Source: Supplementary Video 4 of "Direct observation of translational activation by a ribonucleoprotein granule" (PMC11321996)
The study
The authors use SunTag single-molecule imaging in Drosophila embryos to study translation of nanos mRNA in the germplasm (posterior cytoplasm containing germ granules) and in the rest of the embryo (soma).

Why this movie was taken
It is an example of a FRAP (photobleaching) experiment used to study translation kinetics in the germplasm. Live unfertilized eggs carry a maternally driven suntag-nanos transgene (wild-type or Smaug-site mutant 3' UTR; which one is not stated for this movie). Only the GFP channel is shown, in white: scFv-GFP binds SunTag peptides, and the authors treat bright foci as translation sites (polysomes). Germ granules are not shown. Three arrowed spots were bleached with a 488 nm laser at 40 s, according to the caption; other spots are not arrowed. Single panel, about 12.5 µm wide, 10 s per frame, printed clock 0 to 290 s. By the methods, each frame is a stack of 25 planes 150 nm apart, analysed as a maximum projection. Scale bar 1 µm.

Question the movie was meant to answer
What happens to the fluorescence of individual spots after bleaching, and over what time?

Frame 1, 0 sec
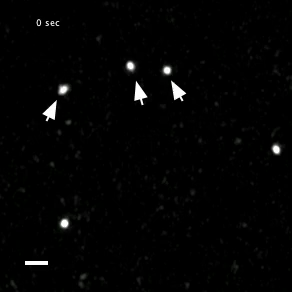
Each bright focus is probably a polysome: one or a few suntag-nanos mRNAs carrying several ribosomes, each trailing a nascent chain whose SunTag peptides have emerged and captured maternally supplied scFv-GFP. In the soma, Smaug binding to the nanos 3' UTR represses translation; in the germplasm, known work shows that localised nanos mRNA escapes this repression, largely through Oskar. An unfertilized egg lacks zygotic transcription, so maternal mRNA alone supplies these sites.

At a translating site, ribosomes initiate, elongate and release finished proteins, so a steady brightness can hide constant turnover. Bleaching will mark the GFP already there. Because scFv binds SunTag tightly, recovery should come mainly from newly made epitopes binding unbleached scFv-GFP as old chains leave, and its pace should reflect ribosome transit; scFv exchange or a neighbouring polysome drifting in could mimic it.

Before bleaching, five compact foci stand far above the background, consistent with many nascent chains at each. Three are arrowed targets and two can serve as unbleached references. The leftmost target is slightly irregular, perhaps two unresolved mRNAs. The much dimmer specks are probably released SunTag proteins or weakly translating mRNAs. One frame cannot show whether ribosomes are moving, and granules are not visible here.

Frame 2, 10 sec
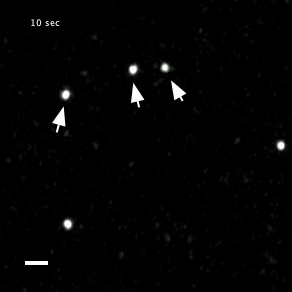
The polysomes keep their nascent-chain load while jostling slowly in the cytoplasm. All five foci stay bright, with no clear loss of scFv-GFP, as expected before the bleach. Ribosomes may be initiating and terminating in balance, but stalled ones would look the same.

Each focus has moved only about 0.15–0.25 µm, in differing directions; the middle and right targets approach each other while the unarrowed focus at far right moves away from them. That argues against simple drift of the whole egg. A freely diffusing mRNP would typically travel a micrometre or more in 10 s, so these polysomes are probably slowed by their size, crowding or attachment to germ granules, which are not shown. Most dim specks cannot be matched between frames, which fits small, fast-diffusing released proteins, though noise contributes.

The leftmost target is now round, which weakens my two-mRNA suggestion; movement during the stack could have distorted it.

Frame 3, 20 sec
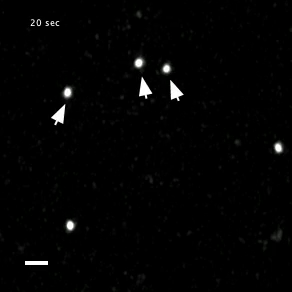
The polysomes keep their scFv-GFP-labelled nascent chains as the bleach approaches: all five foci remain bright, with no loss or gain beyond flicker. Their cores look saturated in this display, so single ribosomes finishing or starting could go unseen.

Mobility differs between sites. The middle target moves about 0.35 µm, while the other four move only about 0.1 µm, so it is probably less constrained, or the granule or cytoplasm around it shifted. It is now about 1.2 µm from the right target, still clearly separate. The far-right reference reverses its earlier direction, which fits confined jostling better than steady transport along microtubules. Such slow movement lets each site be followed through bleaching, though the closing pair could be confused if they meet.

One dim speck left of the far-right focus has stayed within about 0.1 µm of its place in all three frames, fading slightly at first. That suits a weakly translating mRNA better than a freely diffusing released protein, though so dim a signal cannot settle it.

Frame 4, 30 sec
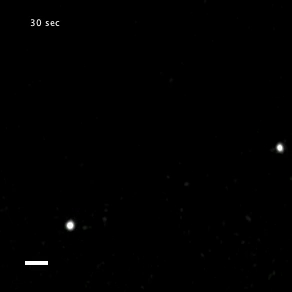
The laser has destroyed the GFP on the nascent chains of the three targeted polysomes, so all three fall to background between 20 and 30 s on the clock. Three sites would hardly run off their ribosomes or leave the 3.75 µm stack together while both references stay bright and nearly still. The caption's 40 s is one frame late by this clock, so recovery should be timed from here.

Bleaching probably spares the mRNA, ribosomes and peptides, leaving chains occupied by dark scFv-GFP. Nothing has clearly returned, as expected if newly made epitopes must accumulate and rapid scFv exchange is minor, though one frame cannot test this.

The bleach reaches well beyond the three sites. Dim specks nearly vanish across the whole field, most completely around the targets, and the far-right reference loses about a quarter of its scFv-GFP signal after holding within 3% before. The lower reference loses about a tenth. Stray bleaching would explain these losses, although ordinary fluctuation could contribute, so the references are not perfect controls. The dim speck left of the far-right reference disappears with the rest, so bleaching can account for it and my weakly translating mRNA idea stands untested.

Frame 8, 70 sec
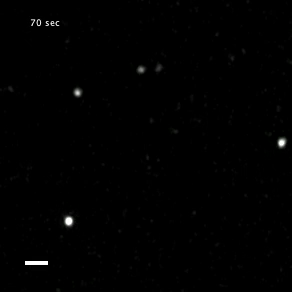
All three bleached polysomes are regaining scFv-GFP, probably because ribosomes are still making new SunTag epitopes. Each site is faintly visible 10 s after the first dark frame and climbs over the next 30 s, to about 45% of its pre-bleach signal at the left target, 27% at the middle and 14% at the right. The spread may reflect ribosome number or initiation rate, though noise and focal depth contribute. The far-right reference also stays about 15–25% below its earlier level, as if partly bleached.

Dim specks return across the field over 10–20 s but remain sparse within 2 µm of the targets. The display clips the diffuse background to black, so this movie does not show how fast free scFv-GFP diffuses back; in the soma bleaching movie of the same study, where that background is visible, most of it returns within about 20 s, making supply an unlikely limit. Ribosomes past the SunTag sequence should keep their dark epitopes until they terminate, so full recovery requires their replacement. scFv exchange or GFP leaving a reversible dark state could add to the rise.

Three sites returning together near their old positions make polysomes drifting in unlikely. The middle and right targets, now about 0.8 µm apart, remain distinct.

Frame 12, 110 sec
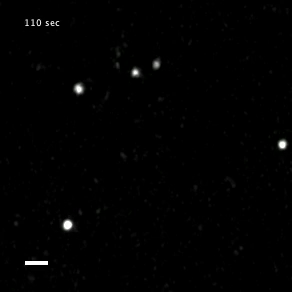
Ribosomes at the bleached polysomes are probably still adding SunTag epitopes while chains carrying dark GFP finish and leave. All three sites gain more scFv-GFP, unevenly. After a small dip at 80 s, the left target climbs steadily to about 90% of its pre-bleach signal; the middle reaches about 60% and the right about 50%, both still clearly short.

The unchanged ranking makes a real difference between sites more likely than flicker, perhaps in ribosome load, initiation rate or bleach depth. Near-saturated display of the brightest cores means that "almost recovered" at the left cannot be called complete.

A rise still under way 80 s after the first dark frame is too slow for free scFv-GFP diffusion and makes fast dark-state recovery or wholly stalled ribosomes unlikely; scFv exchange is not excluded. The far-right reference has also climbed back gradually to about its original level, as partial bleaching and turnover would predict. The middle and right targets have moved apart to about 0.95 µm, so neither gained brightness by merging with the other.

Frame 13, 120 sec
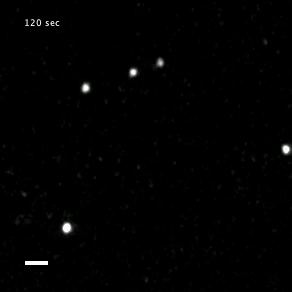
Recovery is still incomplete 90 s after the first dark frame, as expected while some nascent chains carrying dark GFP await replacement. The middle target gains scFv-GFP, to about 70% of its pre-bleach signal, and the right edges up to about 55%. The left slips from about 90% to 80%, which is probably flicker. Steps of 10% in 10 s cannot be read singly, but the upward course at the middle and right has not stopped.

The right target stays dimmest. It was already about 15% dimmer than the other two before bleaching, so a smaller original load explains little of the shortfall; slower initiation or elongation, chance in the timing of a few ribosomes, or laser damage to the mRNA or ribosomes are all possible, and this interval cannot separate them.

The left target moves about 0.3 µm while the middle moves only about 0.1 µm, so motion remains site-specific. The middle and right targets separate to about 1.2 µm, and no other bright focus approaches the three sites, again making signal gain by merging unlikely.

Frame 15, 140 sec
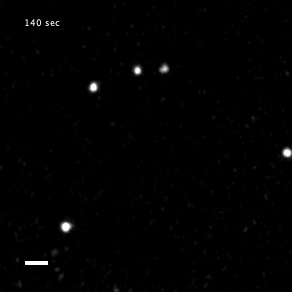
The left polysome probably now carries mostly new nascent chains, holding about 90% of its pre-bleach scFv-GFP 110 s after the first dark frame. The middle polysome dips at 130 s and returns to about 70–75%, so many of its chains may still be dark; its core looks bright, but saturation flatters it.

The right polysome has caught up in total: it reaches about two thirds of its own pre-bleach signal, close to the middle's fraction. Its core is dimmer only because its scFv-GFP is spread over a broader, lobed area at both 130 and 140 s. Two partly resolved mRNAs or an extended polysome could do this, as could movement during the stack, although the repeat makes one chance distortion less likely. Peak brightness therefore underestimates this site.

The left and right targets make single steps of about 0.3–0.4 µm, while the middle moves about 0.1 µm per frame. The middle and right sites remain about 1 µm apart, so neither has merged with the other.

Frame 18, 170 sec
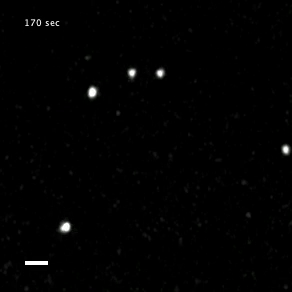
The bleached polysomes keep replacing dark nascent chains with new ones, and the left site has probably finished: from 150 s it holds about 3–10% more scFv-GFP than before bleaching and comes close to the lower reference. The middle and right are still short, at about three quarters and 85% of their pre-bleach signals 140 s after the first dark frame. The right, which had lagged, now has a compact core about as bright as the middle's at 150 and 170 s. This weakens my suggestion of lasting laser damage or slow initiation there.

The right polysome is broad with a dim core at 160 s between those compact frames, yet its total signal hardly changes, so its chains spread out rather than leave. Tumbling of an extended polysome, or movement during the stack, fits this better than two mRNAs separating for good.

The far-right reference is about a fifth below its starting level at 170 s, which sets the scale of ordinary fluctuation; a deficit that size in a single frame means little. The middle target steps about 0.4 µm in the last 10 s, but it and the right target stay 0.95–1.2 µm apart, so the sites recovered without merging.

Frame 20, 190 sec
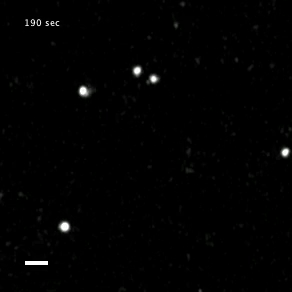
The bleached polysomes have now regained nearly all their scFv-GFP, as expected if ribosome entry and exit are again roughly in balance with mostly bright nascent chains. The left stays at or above its pre-bleach signal, the middle is still creeping up to nearly 90%, and the right touches its pre-bleach level at 180 s before easing to about 87% at 190 s, 160 s after the first dark frame. The far-right reference is small at 180 s and fuller at 190 s, so its earlier shrinkage was fluctuation.

At 190 s, a dim tail trails the left polysome on the side it came from, after a step of about 0.35 µm, so movement during the stack is the likeliest cause. A faint satellite sits about 0.3 µm from the right polysome, ahead of its step; it could be a released SunTag protein, part of an extended polysome or a passing speck. Neither was clear at 180 s, so chain release cannot be claimed.

The middle and right targets close from 1.2 to 0.8 µm, mainly through the right one's last step, but remain distinct, and the closing pair does not brighten by overlap.

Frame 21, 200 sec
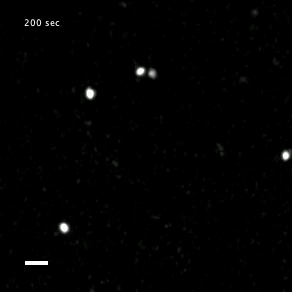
The left and middle polysomes keep their scFv-GFP-labelled chains at near-reference brightness 170 s after the first dark frame, consistent with sustained turnover, while the right polysome dims again. Its core falls clearly below the others and its signal is broad. At 160 s a similar spread left its total signal unchanged, but now the total drops by about 30% in 10 s, so spreading sideways is not enough. Chains finishing together could lower the load; lengthening along the optical axis, movement during the stack or a shift toward the stack's edge are at least as plausible. One frame cannot show lost translation.

The left polysome steps about 0.3 µm back toward where its tail lay and is compact again, which supports motion rather than chain release as the source of that tail. The right polysome's faint satellite is also gone.

The middle and right polysomes now lie only about 0.5 µm apart, still resolved. Their short steps make an identity swap unlikely, but signal overlap becomes a risk if they approach further.

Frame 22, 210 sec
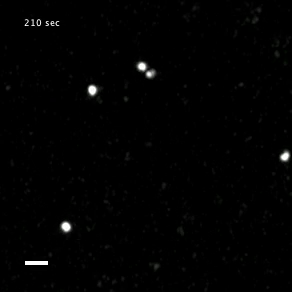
The right polysome still carries a substantial load of scFv-GFP-labelled chains: its core brightens again 180 s after the first dark frame, so the dimming at 200 s was probably not a run-off of ribosomes. It remains below the other two, and its signal is split into a brighter core and a dimmer lobe about 0.2 µm apart.

Because the lobe lies close to the polysome's previous position, movement during the stack could produce it, but an extended polysome or two neighbouring mRNAs with unequal ribosome loads would also fit. The untargeted far-right reference becomes lobed too, so such shapes need not reflect laser damage.

The left and middle polysomes stay at near-reference brightness, as expected for sustained turnover, and move about 0.2 µm. The middle and right cores remain about 0.5 µm apart and resolved; the lobe points away from the middle site, so overlap does not readily explain the right core's gain.

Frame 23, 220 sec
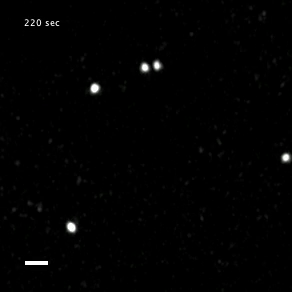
The right polysome regains a compact, bright scFv-GFP core 190 s after the first dark frame, now only slightly weaker than the middle one. Its dip at 200 s was therefore temporary, and a change in its orientation or depth explains that better than ribosomes running off and reloading. A dim shoulder remains, so it may still be an extended polysome. The far-right reference has also lost its lobe, which again marks such shapes as transient. The left and middle polysomes hold their plateau, consistent with continued turnover.

The right polysome makes the largest step, about 0.5 µm, swinging partway around the middle one, which moves only about 0.15 µm. Their spacing stays near 0.5 µm for a third frame. They may share a granule or a cytoplasmic pocket, but earlier separations of 1 µm or more argue against a rigid link. Exchanged identities would need longer combined steps and are less likely, though no longer negligible.

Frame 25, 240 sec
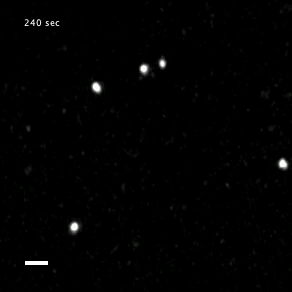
The bleached polysomes keep most of their regained scFv-GFP 210 s after the first dark frame, as expected if new ribosomes keep replacing those that finish. The left and middle sites stay near reference brightness. The right falls to about three quarters of its pre-bleach signal at 230 s and stays there at 240 s, more elongated but no brighter; it had been near 95% at 220 s, so this lies within its earlier fluctuation. The left and middle plateau fits sustained turnover, but once the chains are bright again, it cannot by itself distinguish turnover from stalling.

The right polysome moves about 0.35 µm away from the middle one by 230 s, widening their spacing from 0.5 to about 0.9 µm, then returns slightly. Each keeps its own bright core, so overlap was not sustaining either signal, and a lasting shared anchor becomes less likely. The middle site moves less than 0.1 µm per frame, so its early mobility was probably temporary rather than intrinsically looser confinement.

Faint specks beside the middle site at 240 s could be released SunTag proteins, but they were not seen leaving it.

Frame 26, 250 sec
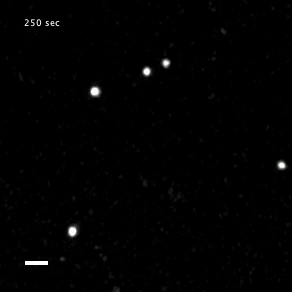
The polysomes keep most of their scFv-GFP-labelled nascent chains 220 s after the first dark frame, with no further net recovery, as expected if ribosome loading and release remain balanced. The left target is still about as bright as the lower reference and is compact and round again. The middle target is smaller, having lost a little over a tenth of its signal, while the right one is rounder and its total is unchanged. The untargeted far-right reference loses more than a quarter in the same 10 s, so losses of this size lie within ordinary fluctuation and need not mean ribosome run-off or a delayed effect of the bleach. It also means that this reference's drop at the bleach might have been chance.

All five sites move only 0.1–0.2 µm. The middle and right targets keep about 0.9 µm apart, but their steps share only part of their direction, which is weak evidence for local cytoplasmic movement carrying the pair.

The faint specks beside the middle polysome are no longer there, which suits fast-diffusing released proteins or noise better than anything tethered to it.

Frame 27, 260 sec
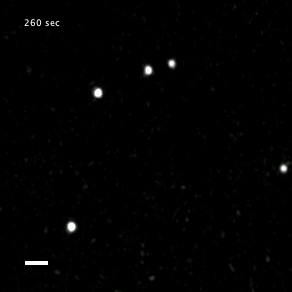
The bleached polysomes still hold their plateau of scFv-GFP-labelled chains 230 s after the first dark frame, as expected if ribosome entry and exit stay balanced. The middle target regains the fuller core it had briefly lost, so that dip was not a run-off. The left target stays close to the lower reference, and the right remains the weakest of the three bleached sites.

The untargeted far-right reference shrinks for a second frame and is now no brighter than the right target. Fewer nascent chains, a shift in depth or gradual imaging bleaching could do this, but its earlier shrinkage reversed and the lower reference stays full, so a general loss of GFP is unlikely. The right target's small deficit therefore falls within the spread among untargeted sites.

The right target steps about 0.25 µm away while the middle moves about 0.1 µm, widening their spacing to about 1 µm; this further weakens my suggestion that local cytoplasmic movement carries them as a pair.

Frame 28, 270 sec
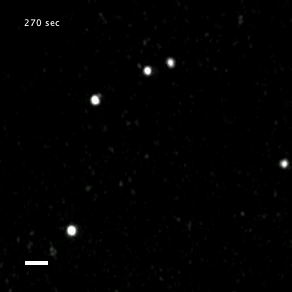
The bleached polysomes still carry near-reference loads of scFv-GFP-labelled chains 240 s after the first dark frame, as expected if ribosome entry and exit remain balanced. The left target is only a little below the lower reference, the middle is slightly smaller, and the right stays a little weaker and broader. The far-right reference stops shrinking, and the lower one is about a fifth brighter than before the bleach, so gradual imaging bleaching does not explain the far-right site's recent loss.

The left polysome steps about 0.3 µm, and a dim nub sits on its trailing side, near where it had been. As at 190 s, movement during the stack is the likeliest cause; a loose end of the polysome or a passing SunTag protein could look the same, and release of a chain was not seen. A faint speck about 0.4 µm from the middle site is equally ambiguous.

The middle and right targets barely move and stay about 1 µm apart, so mobility again differs between sites.

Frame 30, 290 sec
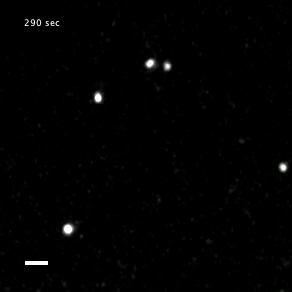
The polysomes hold their renewed scFv-GFP load to the end, 260 s after the first dark frame, probably because ribosome entry and release remain balanced. The left and middle targets stay near their pre-bleach brightness. The right is lobed at 280 s and weaker at 290 s, within its earlier swings. The left site's nub is gone by 280 s, so nothing lasting had formed there.

Across the movie, signal reappears about 10 s after the first dark frame. It passes half its original level after about 60 s at the left site, 70 s at the middle and 80–90 s at the right, and comes close to its final level only after about 120–150 s. That pace fits replacement of dark nascent chains during ribosome transit. Saturated cores and only three sites preclude a precise rate; excluding scFv exchange would need a translation inhibitor.

The middle and right polysomes each step about 0.25 µm by 290 s, closing from 1.0 to 0.75 µm. They remain resolved, so site-by-site recovery, rather than merging, explains their signals.

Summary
Maternal suntag-nanos mRNAs in the germplasm probably carry several ribosomes each. Their nascent chains expose SunTag peptides that capture scFv-GFP, making each polysome a bright focus. Five such foci are bright and nearly stationary from 0 to 20 s. By 30 s on the clock (the caption says 40 s), three targets have dropped to background. Two references stay bright, but the far-right one loses about a quarter of its signal and dim specks nearly vanish across the field, so some bleaching probably reached beyond the targets. The targets reappear faintly at 40 s. By 110 s the left, middle and right sites have regained about 90, 60 and 50% of their pre-bleach signal, and by 150–180 s they are close to their final levels: about 105, 90 and 80%, with swings of 10–30% until 290 s. The simplest explanation is that translating ribosomes expose new epitopes, which bind unbleached scFv-GFP, while chains carrying dark GFP finish and leave. The display clips the free scFv-GFP background; in the soma bleaching movie most of it returns within about 20 s, so its supply probably does not set the pace. The polysomes jostle, typically 0.05–0.4 µm per 10 s, without merging.

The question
Bleached spots lose nearly all their fluorescence within one frame, then recover individually. Signal returns about 10 s after the first dark frame (30 s), reaches half its original level after about 60–90 s and comes close to a plateau after about 120–150 s. The frames at 20, 30, 70, 110 and 170 s show this best; 190–290 s show the plateau. The movie answers the question clearly for the course of recovery, but only partly for kinetics. Saturated cores (which make recovery look earlier and fuller than it is), 10 s sampling, imperfect references and three sites prevent a precise rate or recovered fraction. Modelling of such experiments also finds that recovery depends heavily on random initiation, so FRAP estimates elongation poorly (PMC6816579). The movie does not prove that translation drives recovery, because scFv exchange was not tested.

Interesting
1. The three polysomes recover at different speeds: the left leads, and the right lags early but matches the middle's fraction from about 130 s. Initiation or elongation may differ, or chance ribosome timing may suffice; the right's broad shape also lowers its peak. The early difference is measured; its cause is a guess. Test: integrate unsaturated signal over the whole stack at many sites, and repeat the bleach on one site.

2. The far-right reference drops by about a quarter at the bleach and climbs back by about 120 s, as a partly bleached, translating site would. A similar drop at 250 s without a bleach means that fluctuation is not excluded. Low confidence. Test: compare references at increasing distances from the bleach.

3. Some polysomes become lobed and then compact again, including the untargeted far-right site at 210 s. At 160 s the right site spread without losing total signal, so its chains had not left. Extended polysomes may tumble, or neighbouring mRNAs may separate briefly; movement during the stack is at least as likely. Low confidence. Test: fast imaging with labels at both mRNA ends, or single-molecule FISH in fixed eggs.

4. Polysomes differ in net travel: the left target ends about 1.5 µm from its start, but the right target and lower reference only about 0.2–0.3 µm. Attachment to germ granules could differ, although random walks from so few sites could also diverge this much. Test: track many sites with granules and mRNA labelled.

